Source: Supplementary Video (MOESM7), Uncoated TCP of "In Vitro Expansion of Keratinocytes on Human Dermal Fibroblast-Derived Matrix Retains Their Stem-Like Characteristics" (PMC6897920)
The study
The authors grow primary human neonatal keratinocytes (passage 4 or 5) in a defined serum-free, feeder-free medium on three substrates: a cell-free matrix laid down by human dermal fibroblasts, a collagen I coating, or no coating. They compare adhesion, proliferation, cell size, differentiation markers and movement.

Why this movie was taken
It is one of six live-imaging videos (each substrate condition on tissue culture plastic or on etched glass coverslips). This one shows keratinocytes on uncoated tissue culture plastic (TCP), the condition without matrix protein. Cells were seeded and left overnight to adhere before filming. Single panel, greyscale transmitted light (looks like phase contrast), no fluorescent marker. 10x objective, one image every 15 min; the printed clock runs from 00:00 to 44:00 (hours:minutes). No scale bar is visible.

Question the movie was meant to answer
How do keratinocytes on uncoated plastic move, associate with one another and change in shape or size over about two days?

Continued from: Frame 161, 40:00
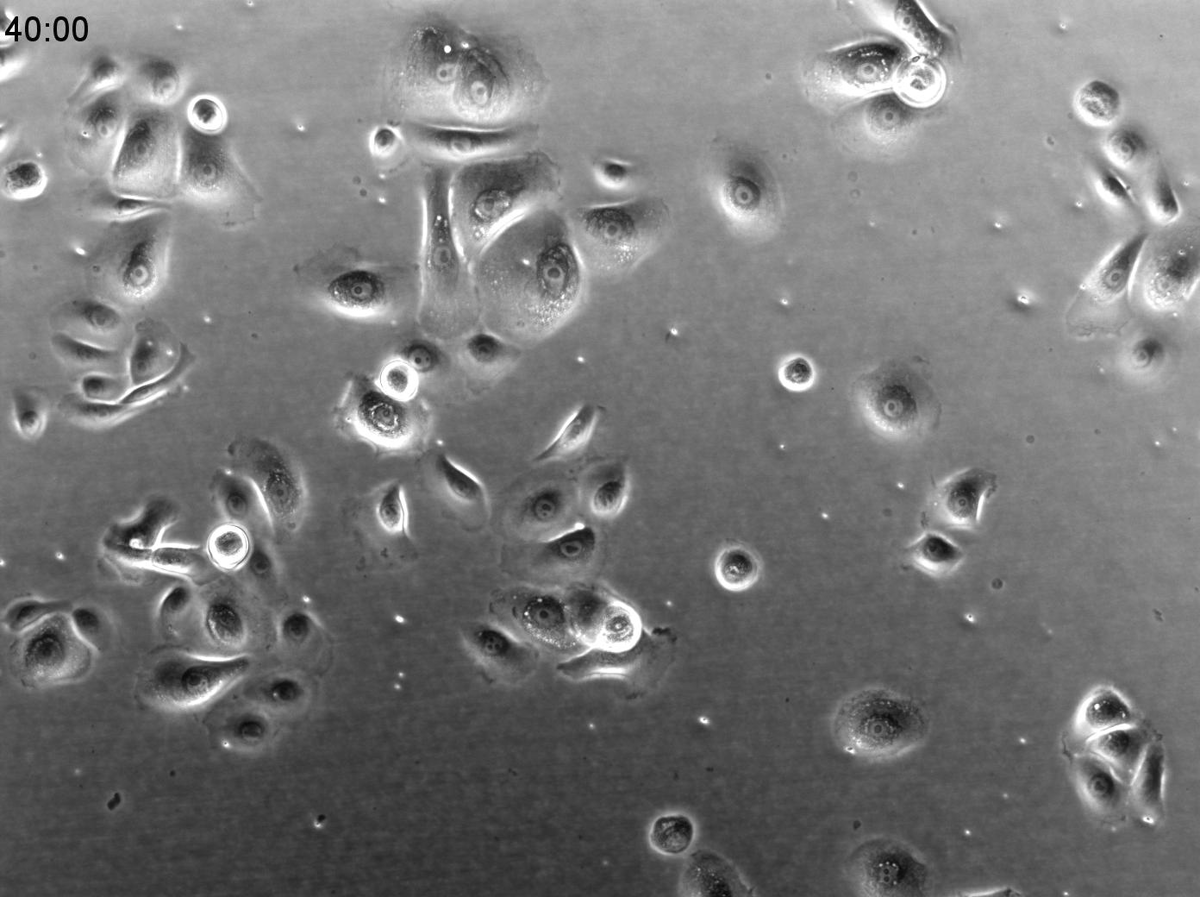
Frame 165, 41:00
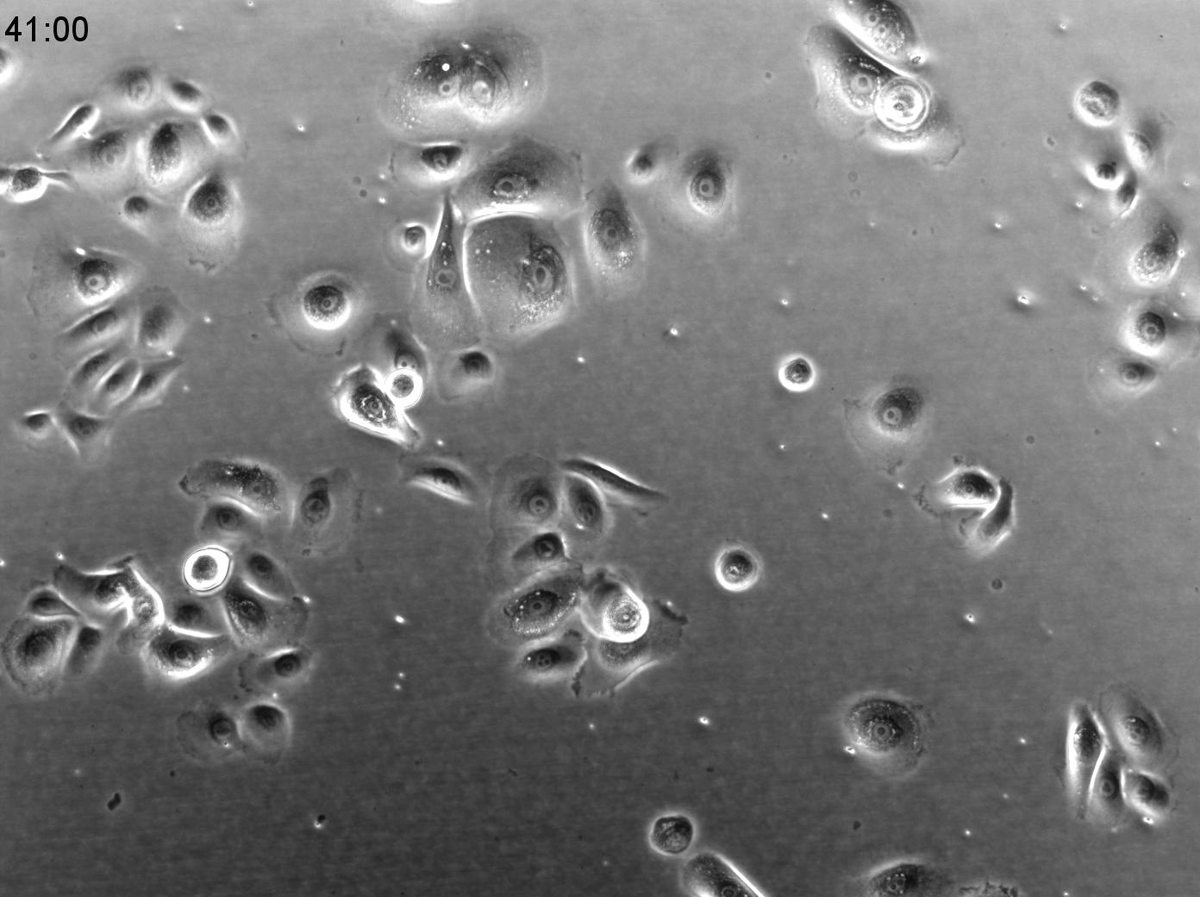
The keratinocytes complete a division and recapture most of the cells that had strayed onto bare plastic. In the upper-left colony, the cell that rounded by 40:00 is a doublet at 40:15 and two small cells by 40:30, which have moved apart by 41:00, so that rounding was mitosis. The small rounded cell beside the upper cluster instead elongates and slides down the stretched cell, apparently still as one cell, which favours temporary loss of adhesion. The lower-left sphere remains unresolved after at least 75 minutes.

Of the three fanned-out cells, one crawls against the lower-left colony's large granular cell by 40:30 and spreads there, another stretches along the lower-central group, and the third stays in the gap. The right-centre pair also touches again, so its separation was brief. Young junctions probably yield but re-form readily on contact. The two large cells of the upper cluster keep their bright border while reshaping around it, consistent with a firmer junction. The central sphere remains round after about 32 hours.

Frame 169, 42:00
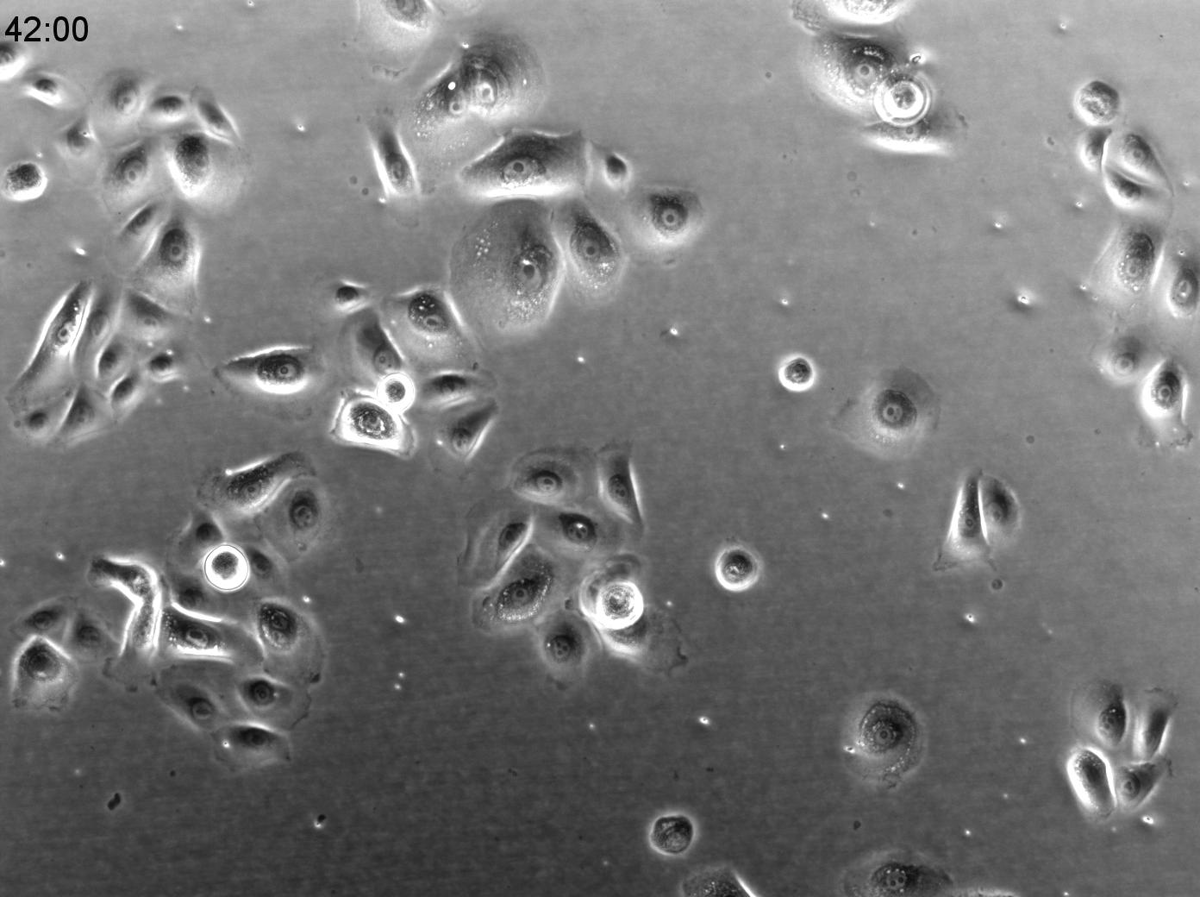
The keratinocytes gather around the vacuolated cell as the upper cluster, so far the firmest group, loosens. Its stretched cell, anchored by a thin tail where the two large cells meet, loses that tail between 41:30 and 41:45, then shortens and crawls down beside the vacuolated cell. The large cells' straight borders turn curved as their long shared edge breaks up by 42:00, probably because tension across the cluster fell. This corrects my view of that junction as durable: it lasted hours, but still yielded.

Other cells converge too: a small cell crawls down, the gap cell turns back up, and the disc-shaped solitary cell polarises and approaches without clear contact. Below, the lower-left colony's outlying pair rejoins it.

I see no clear division. The lower-left sphere has not split after at least 2 h 15 min, making ordinary mitosis less likely. At the left edge a small cell draws in the long process it had stretched across an immobile round cell, shortens by 41:45 and respreads without dividing. The central sphere persists at about 33 hours.

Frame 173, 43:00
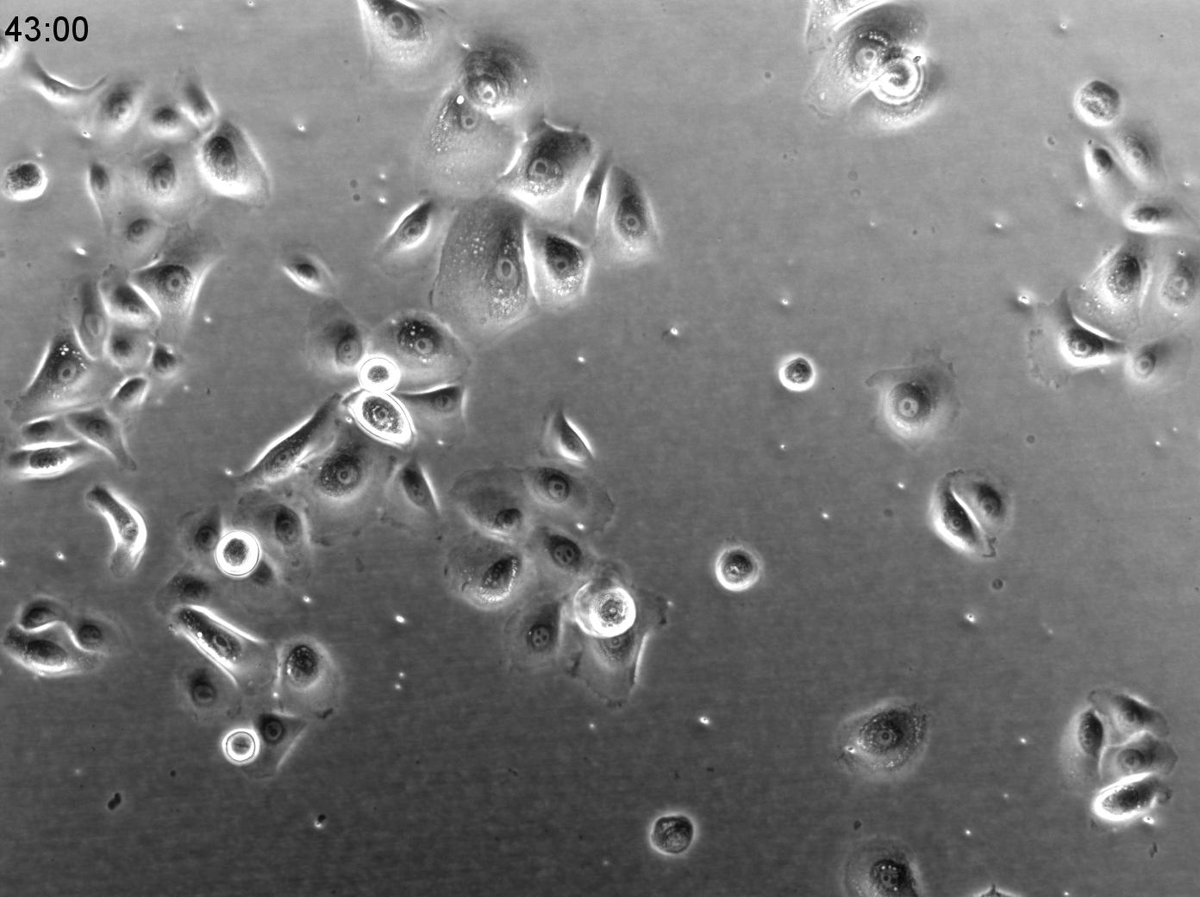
The keratinocytes build a fresh bridge between the group around the vacuolated cell and the lower-left colony, even as that colony sheds its outer cells. The newly polarised solitary cell crawls down against the colony's upper granular cell by 42:15. By 42:30 it has turned beside the vacuolated cell and fans a broad lamella downward, while the granular cell leaves the colony's edge and stretches; by 43:00 these two span the gap. Lamellipodia probably close such gaps quickly; whether the new contacts hold is open, since earlier bridges failed. The gap cell itself stays just below the vacuolated cell, near the lower-central group. At the colony's left side the long, bent cell shortens and pulls free, leaving the outlying group isolated again.

The upper cluster tightens: two cells pack against its right side and straight borders reappear, so the loosening I described was temporary.

I see no clear division. At the lower edge of the lower-left colony a spread cell rounds into a bright sphere by 43:00, too early to call mitosis. The other lower-left sphere is unsplit after at least 3 h 15 min, and the central sphere persists at about 34 hours.

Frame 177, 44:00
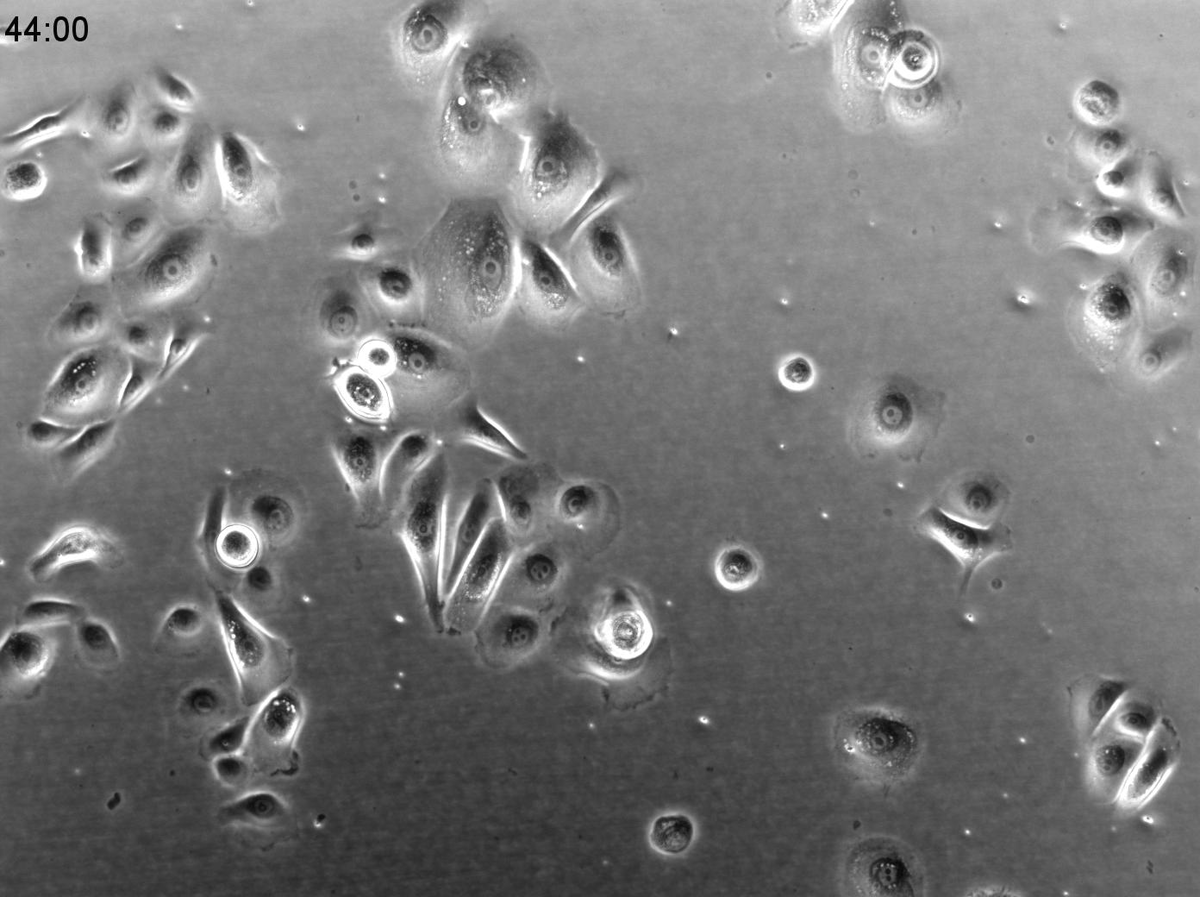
The keratinocytes end the movie still dividing and still trading neighbours. At the lower edge of the lower-left colony, the bright sphere I left unclassified divides at about 43:15, leaving two small spread cells by 43:30, so it was mitotic. The colony's other sphere remains unsplit after over four hours, and the central one after about 35, which fits arrest or death.

The fresh bridge fails by 43:30. Its broad-lamella cell detaches and crawls into the lower-central group, lying parallel with stretched cells there by 44:00; its taut partner shortens, respreads and tucks beneath the vacuolated cell. Two small cells meanwhile gather above that cell. Traction probably still breaks young cadherin contacts, while contact aligns cells wherever they land.

Over 44 hours, keratinocytes on bare plastic migrate, divide and form colonies, but these keep exchanging members and never seal into a sheet. Large flat cells persist beside small dividing ones, a mixture that may reflect partial differentiation, though shape alone cannot prove it.

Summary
On bare plastic, these keratinocytes spread, pull themselves along with lamellipodia and divide, probably gripping laminin-332 and fibronectin that they secrete; keratinocytes do deposit laminin-332 on culture plastic (PMC3341393). After a night's adhesion (00:00) they form scattered cells and small groups. The large central group disperses within about three hours, so migration does not require supplied matrix. Division is clear from about 06:15. About thirty can be followed: a first wave between 06:00 and 10:00, few until 22:00, a second wave from 22:30 to 29:00 (six of them after 27:15), then scattered ones at 32:00, 35:30, 37:00, 40:15 and 43:15. Dividing cells usually round for about an hour or less, and their daughters soon flatten and crawl.

Traction repeatedly breaks young contacts, and crawling remakes them. The lower-left colony splits by 22:00 and regathers by 24:00; bridges toward it fail around 38:00 and 43:30. Even the long straight border between two large upper cells yields by 42:00. Stretched cells often lose an end, contract and respread, as expected when actomyosin tension outruns adhesion. By 44:00 the population is denser but still broken into groups.

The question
The movie answers this partly. It clearly shows that movement is individual and often reversible, with frequent partner exchange; many isolated cells, by contrast, barely travel (compare 00:00 and 44:00). Association is provisional: colonies tighten, shed members and never form a sheet (22:00, 34:30, 40:00, 44:00). Shape switches between disc, fan, spindle and sphere within an hour or so. Very large flat cells are present from the start, are prominent in the upper cluster from about 11:00, and persist beside small daughters. Without tracking or a scale bar, average speed and size are unmeasured; without markers, differentiation is untested; and one condition cannot show what matrix would change.

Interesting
The central sphere, round from about 09:00, neither divides nor lyses in 35 hours and is towed by neighbours. It blebs around 29:00, and by 34:30 it is about a third wider and mottled inside; by 44:00 it overlaps its spread carrier. It could be a dying cell held by residual contacts, a mitotic arrest, or a cell being engulfed (entosis can follow matrix detachment or mitotic rounding in other epithelia, PMC5505699). Towing is fairly sure, swelling favours death, engulfment is a guess. A smaller sphere in the upper cluster stays round from 22:00 to the end, and similar ones persist on fibroblast matrix, so bare plastic alone is not the cause. Viability dye, phospho-histone H3, and confocal imaging of membrane-labelled cells would separate these.

Isolated spread cells at right-centre and below stay almost in place, while clustered cells roam. They may be held by the laminin-332 matrix they deposit, which supports strong adhesion but slows keratinocyte migration (PMC3341393), or neighbours may supply motility factors, or the isolated cells may be differentiated. The contrast is moderately sure, its cause unknown. Laminin-332 staining, and tracking cells replated on cell-conditioned plastic, would test it.

Divisions I could follow gave small daughters, while many large flat neighbours persisted. Proliferative and committed cells may share colonies; in human epidermis a mitosis block links cycling to differentiation, with endoreplication (PMC3004957), which could enlarge cells. Confidence is low to moderate. Lineage tracking followed by EdU, DNA content and involucrin staining would test this.

